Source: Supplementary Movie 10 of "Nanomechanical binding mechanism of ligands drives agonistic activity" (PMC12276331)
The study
The authors compare how human CD40, an immune-cell receptor, interacts with its natural trimeric ligand CD40L and with anti-CD40 antibodies, using single-molecule force measurements on cells and high-speed atomic force microscopy (HS-AFM) of purified proteins.

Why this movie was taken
It is one of several HS-AFM films of CD40L together with CD40. No cells are present: soluble human CD40L and the extracellular part of human CD40 (10 nM stocks, mixed 1:3) lie on nickel-treated mica in buffer. A tip scans the surface line by line; there is no fluorescent marker. Colour shows height, from dark brown (low) to yellow and white (high). Horizontal streaks follow the scan lines, and the tip can make molecules look wider than they are. Dashed circles were added by the authors: blue marks a place they judged to be a CD40L:CD40 bond, white an unbound state. Single panel, 10 frames, printed clock 0.000 to 3.501 s (about 0.39 s per frame). Scale bar 10 nm.

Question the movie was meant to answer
Does CD40 contact a single CD40L molecule, where around it, how many contacts are there at once, and do they change with time?

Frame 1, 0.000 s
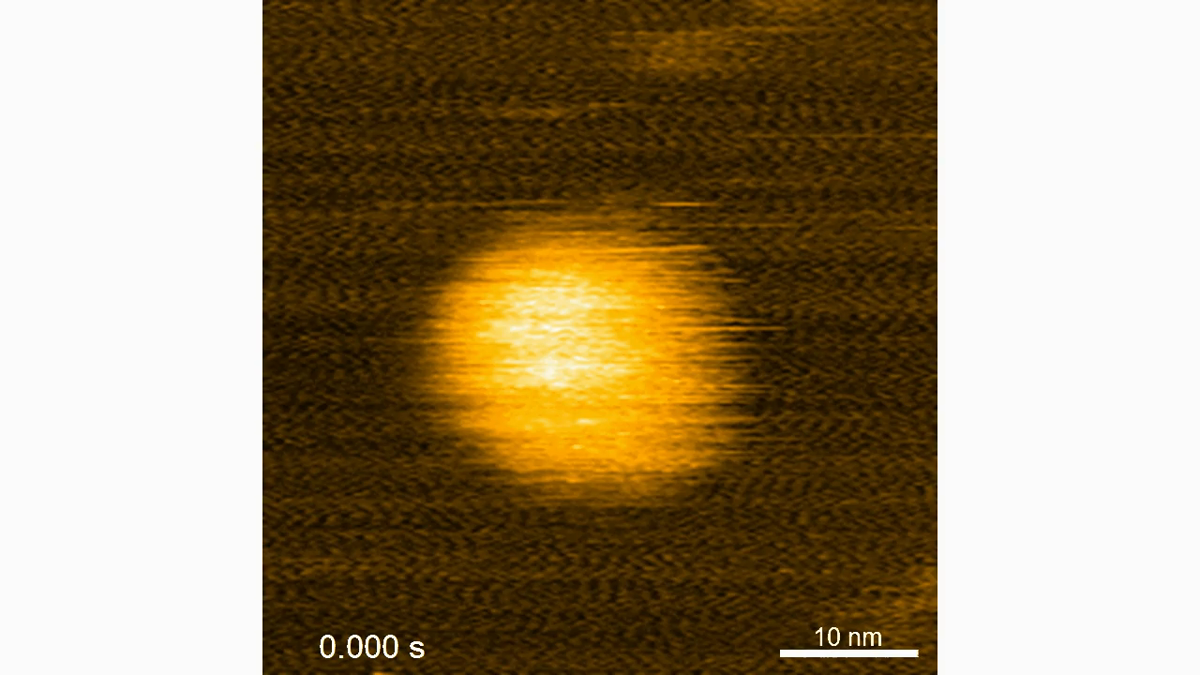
CD40L is a TNF-family ligand displayed by activated T cells. It folds as a compact homotrimer with a potential CD40-binding site at each groove between neighbouring subunits, so one trimer can in principle hold three receptors, although the crystal structure of the complex caught only two (PMC6683420). On B cells and dendritic cells, this gathering of CD40 brings the receptors' cytoplasmic tails together, which recruits TRAF proteins and starts signalling. Here only the elongated, cysteine-rich extracellular part of CD40 is present, with no membrane or tail, so the movie can probe binding but not signalling: how many sites around one ligand are occupied, where, and for how long. CD40 ectodomains can also join one another, as the authors' film of CD40 alone shows, so a contact may be one receptor or a small assembly.

At the start, one tall particle sits nearly alone on the mica, most likely a CD40L trimer. Its highest part, roughly 10 nm across, lies off-centre within a lower skirt that brings the whole to about 20 nm. In the authors' film of CD40L alone the particles are nearer 14 nm wide, so a blunter tip, or CD40 already lying against this ligand, must add the rest. The streaky flank says little about CD40: CD40L alone shows streaks on the same side, as poor tip tracking there would produce. No separate CD40 can be resolved and the authors mark no bond, so occupancy is undetermined. Faint, low patches some distance away could be loosely adsorbed protein, perhaps free CD40.

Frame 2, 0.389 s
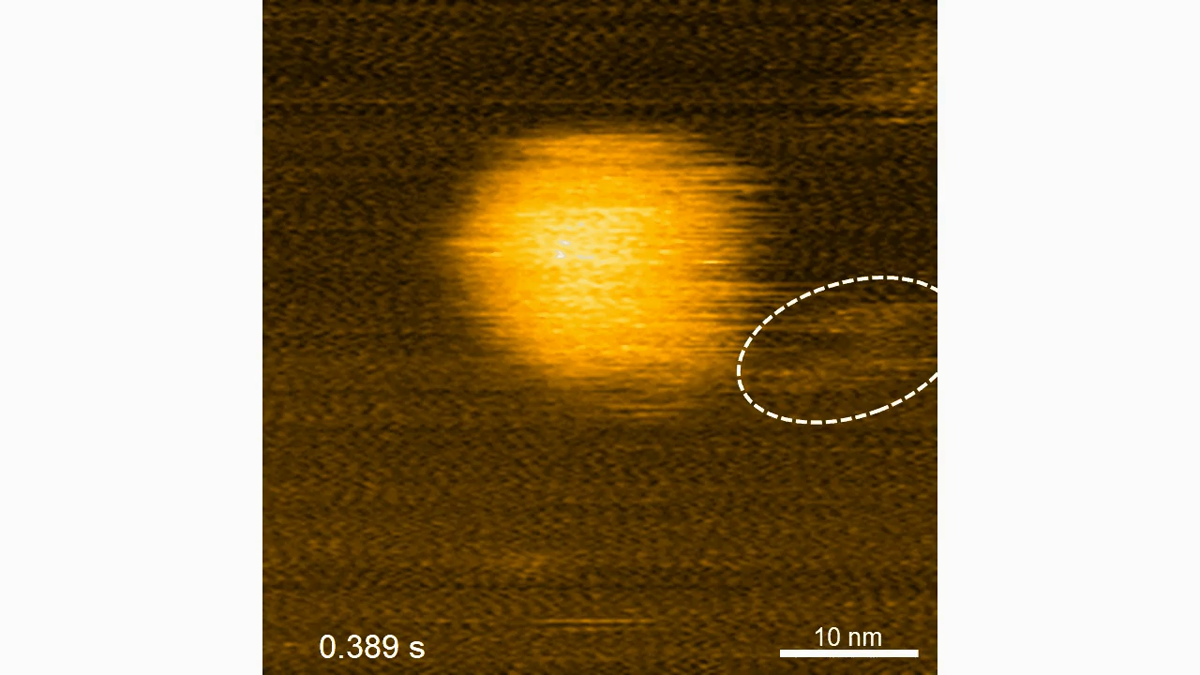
A CD40 molecule is probably now close to the ligand but not attached to it. The authors mark an unbound state beside the lower flank of the trimer, where a faint, low smear lies a few nanometres beyond the ligand's edge with no continuous ridge joining the two. Such weak relief fits a slender receptor ectodomain that is loosely held on the mica and moves while the tip crosses it. CD40 diffusing freely in solution would pass far too quickly to be imaged. The smear stands less than a tenth as high as the ligand, so its identity rests partly on the authors' call. A more distinct faint patch, unmarked, lies about 15 nm off the upper flank and is an equally good candidate for free CD40.

The CD40L particle has shifted by roughly 7 nm yet keeps its size and off-centre peak, so it remains one intact assembly. Stage drift or sliding on the mica could explain the shift; the faint patches do not keep their place relative to the ligand and so give no fixed landmark. Whether the receptor beside the lower flank is arriving, has just left or is merely passing is unknown, and the ligand's other sites remain unresolved.

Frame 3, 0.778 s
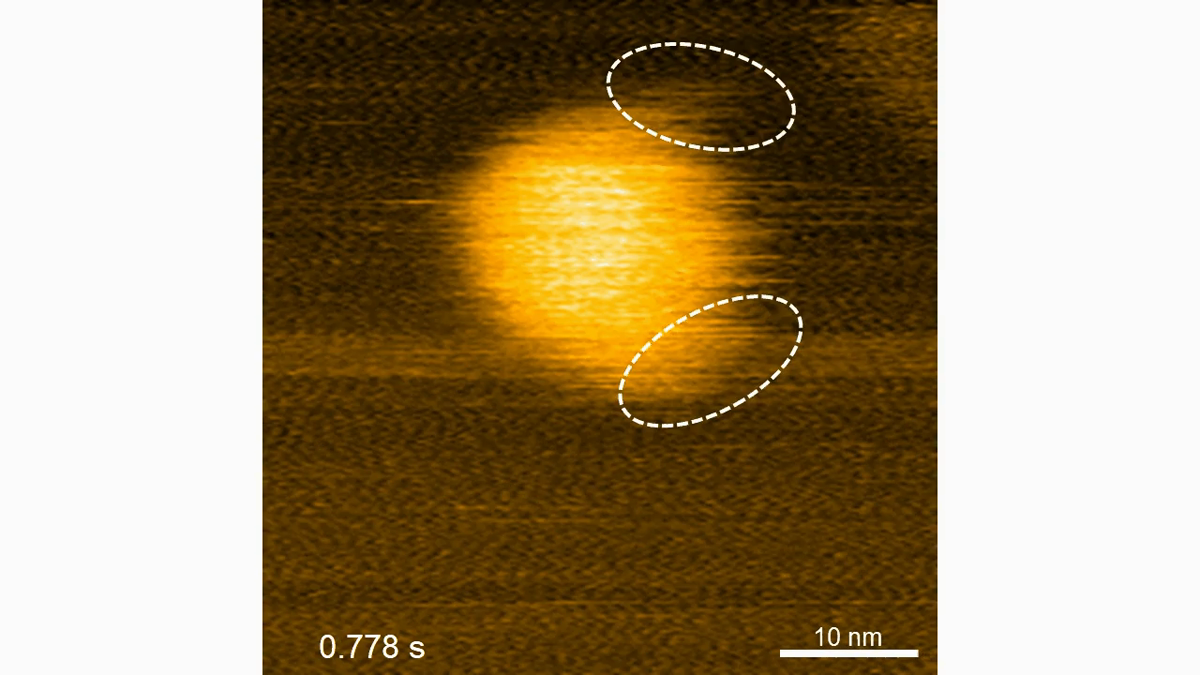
Two CD40 molecules may now be near the same ligand, though neither is judged bound. The authors mark unbound states at two places around the CD40L trimer, roughly a quarter-turn apart. At the new one, only a wispy fringe extends from the ligand's edge. At the other, a low shoulder now merges with the lower flank, where a gap of a few nanometres separated the smear from the ligand before. If this is the same receptor, it has moved in to touching distance within 0.4 s, but a different molecule could equally have arrived.

Contact in outline need not mean a bond: a receptor can lie against the ligand without docking in a subunit groove, and tip broadening can close a small gap. Both candidates also lie on the streaky side, and a raised band of scan lines exaggerates the lower one. The trimer stays compact and has moved little, so these changes are at its periphery. The angle between the two is loosely compatible with neighbouring grooves, but too uncertain to assign sites.

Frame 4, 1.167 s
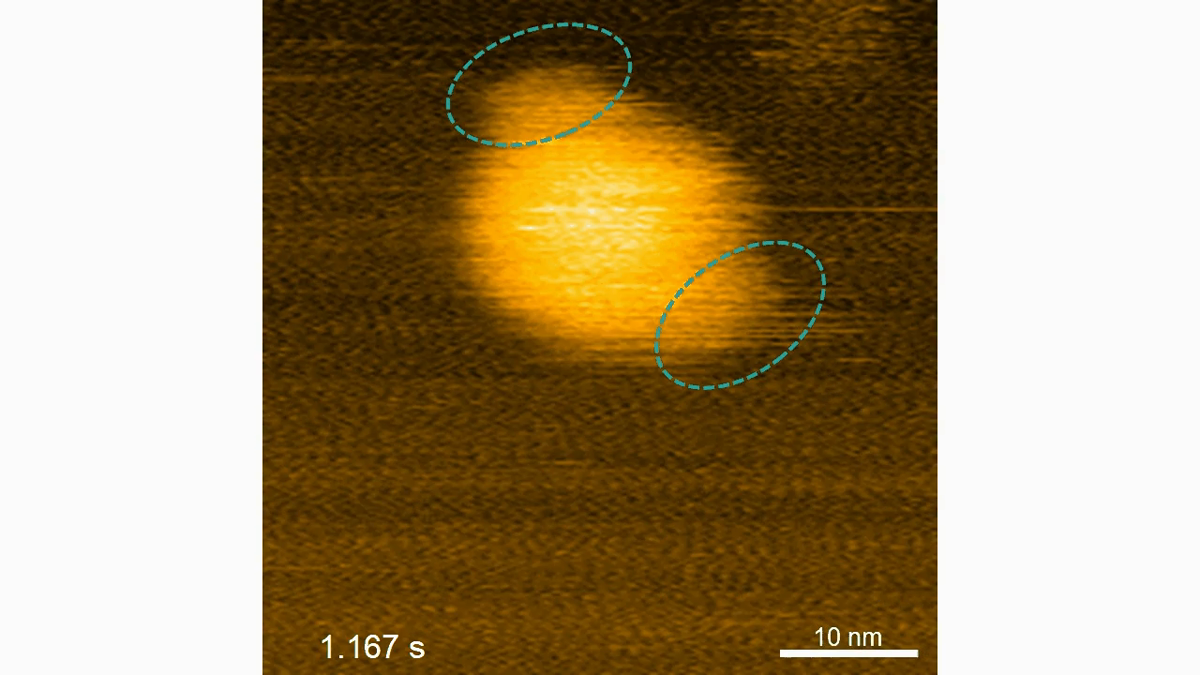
CD40L now probably holds CD40 at two places at once, the first in this movie that the authors judge to be bonds. The clearer one is a low, rounded lobe that has appeared on the ligand's upper flank, where the rim was smooth before, and projects about 2-3 nm. It joins the body without a gap and keeps its shape over many scan lines, as expected of a receptor that stays put. The second is on the lower flank, where the ligand already had a streaky shoulder. That shoulder now stands out further, roughly 4 nm beyond the rim against less than 3 nm in the earlier scans, and holds over half as much relief again. The gain supports added CD40, but the older shoulder makes this bond less clear-cut. Each contact could be one receptor or a small CD40 assembly.

The lower receptor may be the earlier candidate, now docked. The upper lobe lies about 60° around the rim from the former wispy fringe while the lower contact moved little, so rigid rotation of the complex cannot explain both; a new arrival or a receptor relocating could. The contacts lie roughly 150° apart, loosely compatible with two of three grooves. On a cell, such double occupancy would begin to pair receptor tails; the third site remains unresolved.

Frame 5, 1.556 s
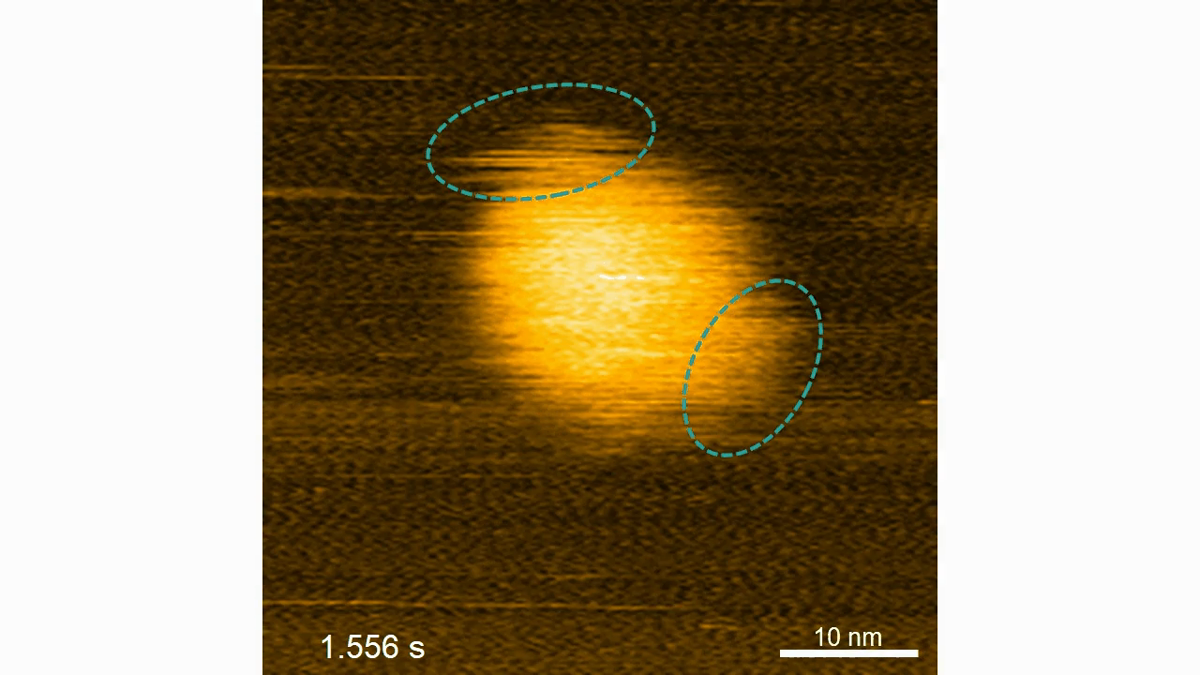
Both CD40 ectodomains probably stay on the ligand, but the upper one has become more mobile. The authors still mark two bonds, and both contacts have shifted about 4 nm in the same direction as the CD40L trimer, keeping roughly the same places around its rim. That fits a complex moving as a unit, although stage drift would shift bound and merely neighbouring proteins alike.

The upper receptor, a smooth lobe before, now appears as separate streaks reaching sideways from the ligand, so successive tip passes find it in different positions. About as much relief remains there as before, so the protein has not left. One explanation is a CD40 anchored at one end whose free part swings; a loosening bond or a push from the tip would look similar. The lower shoulder has a smoother edge but has not grown, and it still stands out further than before any bond was marked, as a retained receptor should.

If these are the same molecules, double occupancy has lasted about 0.4 s, though release and rebinding between scans would be missed. A third receptor still cannot be resolved.

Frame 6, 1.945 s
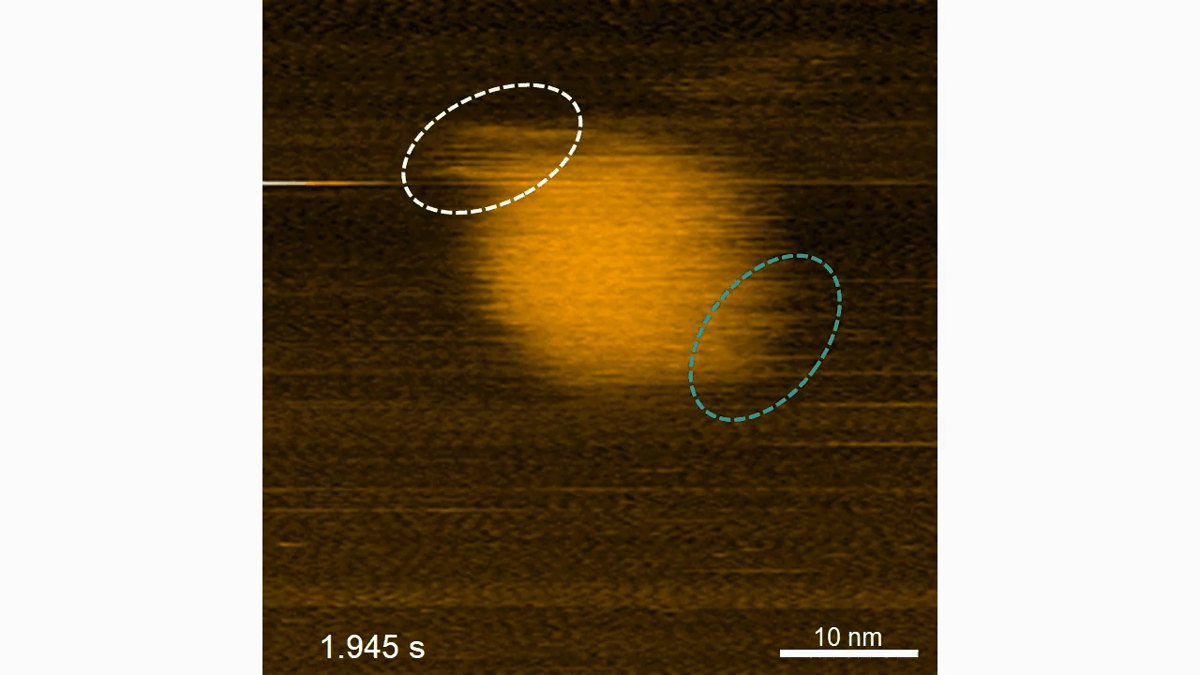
The CD40L trimer has probably dropped from two bound CD40 ectodomains to one. The authors now mark the upper receptor as unbound, and it appears as ragged streaks reaching sideways from the ligand's shoulder, 4-5 nm further around the rim. Less than half of its earlier relief remains on that flank. Because the streaks still touch the ligand, no clean detachment is visible; the receptor may have left its groove but remain alongside. This favours the loosening bond suggested earlier over a firmly anchored, swinging CD40. The tip may have helped: in other HS-AFM work, scanning broke even biotin-streptavidin bonds (PMC7496922).

The ligand body has shifted about 2 nm and the lower contact moved roughly with it, while the upper receptor mainly slid sideways. That supports a lower bond still holding, now for about 0.8 s if it is the same molecule, so occupancy at one site can apparently change without releasing the other.

The trimer's apparent loss of height is probably colour rescaling to a scan-line spike. A faint patch beyond the upper flank could be free CD40; similar patches lay on that side up to 1.167 s but were not seen there in the last scan.

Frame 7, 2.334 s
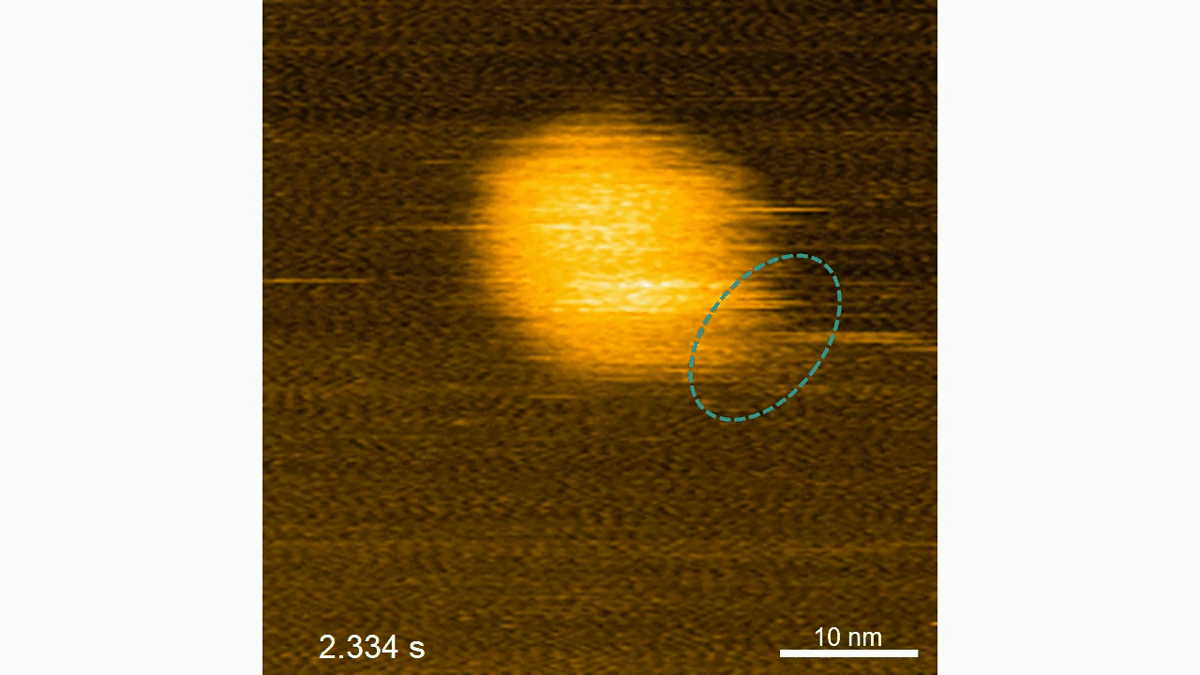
The upper CD40 has probably now left the CD40L trimer altogether. The ragged streaks that reached from the ligand's upper shoulder are gone, leaving a smooth, rounded edge, and the authors no longer mark anything there. This strengthens the reading that its bond had failed by the previous scan. The receptor may have desorbed into the buffer, been pushed away by the tip, or moved flush against the ligand where it cannot be resolved. The faint patch beyond that flank has also vanished, as expected of weakly held protein.

The authors still judge the lower CD40 bound, about 1.2 s after first marking it, if it is the same molecule. Its shoulder keeps about the same relief as in the last two scans, still more than before any bond was marked. A few long streaks now cross its edge, but they occupy single scan lines, one running far past the complex, so they are more likely tip noise than a receptor working loose. One site thus appears to outlast another on the same trimer.

The trimer's tall, off-centre peak is back in view with little change in outline, supporting colour rescaling rather than a real height loss earlier.

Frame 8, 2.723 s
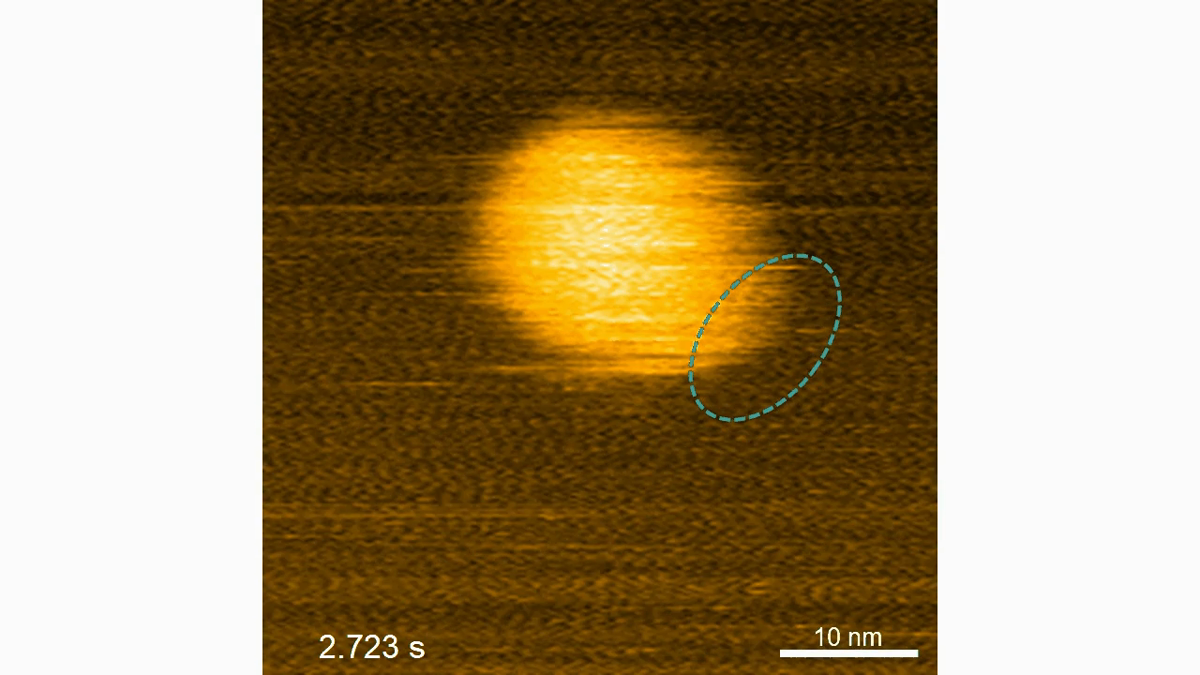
The remaining CD40 probably still occupies its site on CD40L, with no measurable change in the contact. The lower shoulder projects roughly 3 nm beyond the ligand's rim with the same relief as in the last two scans, and the authors still mark a bond. Its edge is clean again, without the isolated streaks of the last scan. The unchanged relief supports tip noise as their cause, rather than a receptor that began to release and then settled back.

If this is one molecule, the contact has lasted about 1.6 s, although a quick release and rebinding, or exchange with another CD40, would look the same at this scan rate. The upper flank stays smooth, so no receptor has returned there. The trimer has hardly moved, and it continues to hold one resolvable CD40.

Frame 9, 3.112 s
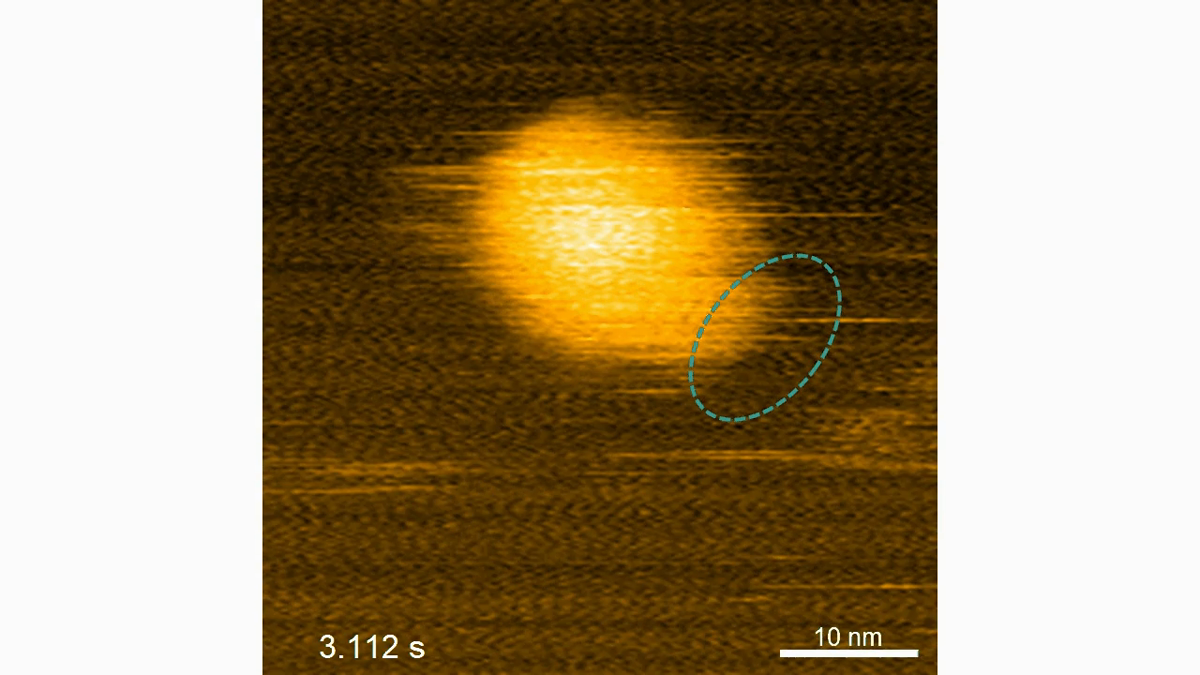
The lower CD40 probably remains on the CD40L trimer, while something new disturbs the opposite flank. The lower shoulder is as prominent as at any time since the bond was first marked, projecting about 4 nm and running without a gap into the marked place. If one molecule is responsible, the contact has lasted about 1.9 s. Short streaks along its edge are no more marked than on the same flank before any bond, so they do not show that the receptor is loosening.

On the far side of the ligand, next to where the upper receptor was last seen, streaks now reach about 5 nm outward. They come in several groups spread over much of that flank. That edge is smooth in most scans here and usually so in the authors' film of CD40L alone, so a CD40 briefly touching or returning to that side is a reasonable guess. The authors mark no bond there, however, and a moment of poor tip tracking cannot be excluded. A faint patch about 10 nm beyond the lower contact could be loosely adsorbed CD40. Only one contact remains convincing.

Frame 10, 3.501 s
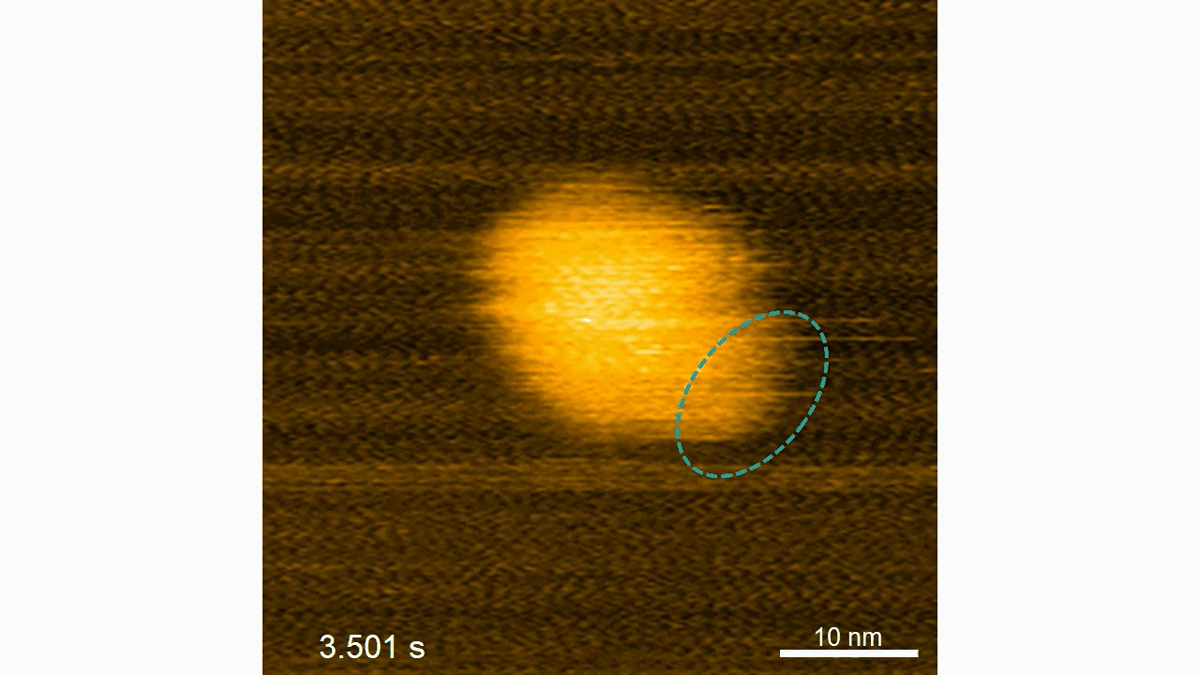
The lower CD40 probably stays bound to CD40L through the last scan: its shoulder is still a broad lobe continuous with the ligand, as prominent as in the scan before. Ligand and contact have moved 4-5 nm together, as a bound complex would, though drift gives the same result. Since 1.167 s the shoulder has stayed clearly above its earlier size without fading, which favours a retained receptor over progressive release.

The streaks on the opposite flank have gone, so they reflected at most a brief encounter and possibly only tip noise. The faint patch beyond the lower contact has vanished too. The dimmer peak is probably colour rescaling to one bright speck.

If one molecule is responsible, this bond has lasted at least 2.3 s, and the movie ends before any release. Over the sequence, a single CD40L went from no judged bonds to two, then one, suggesting that its sites fill and empty separately. Three bonds at once were never resolved.

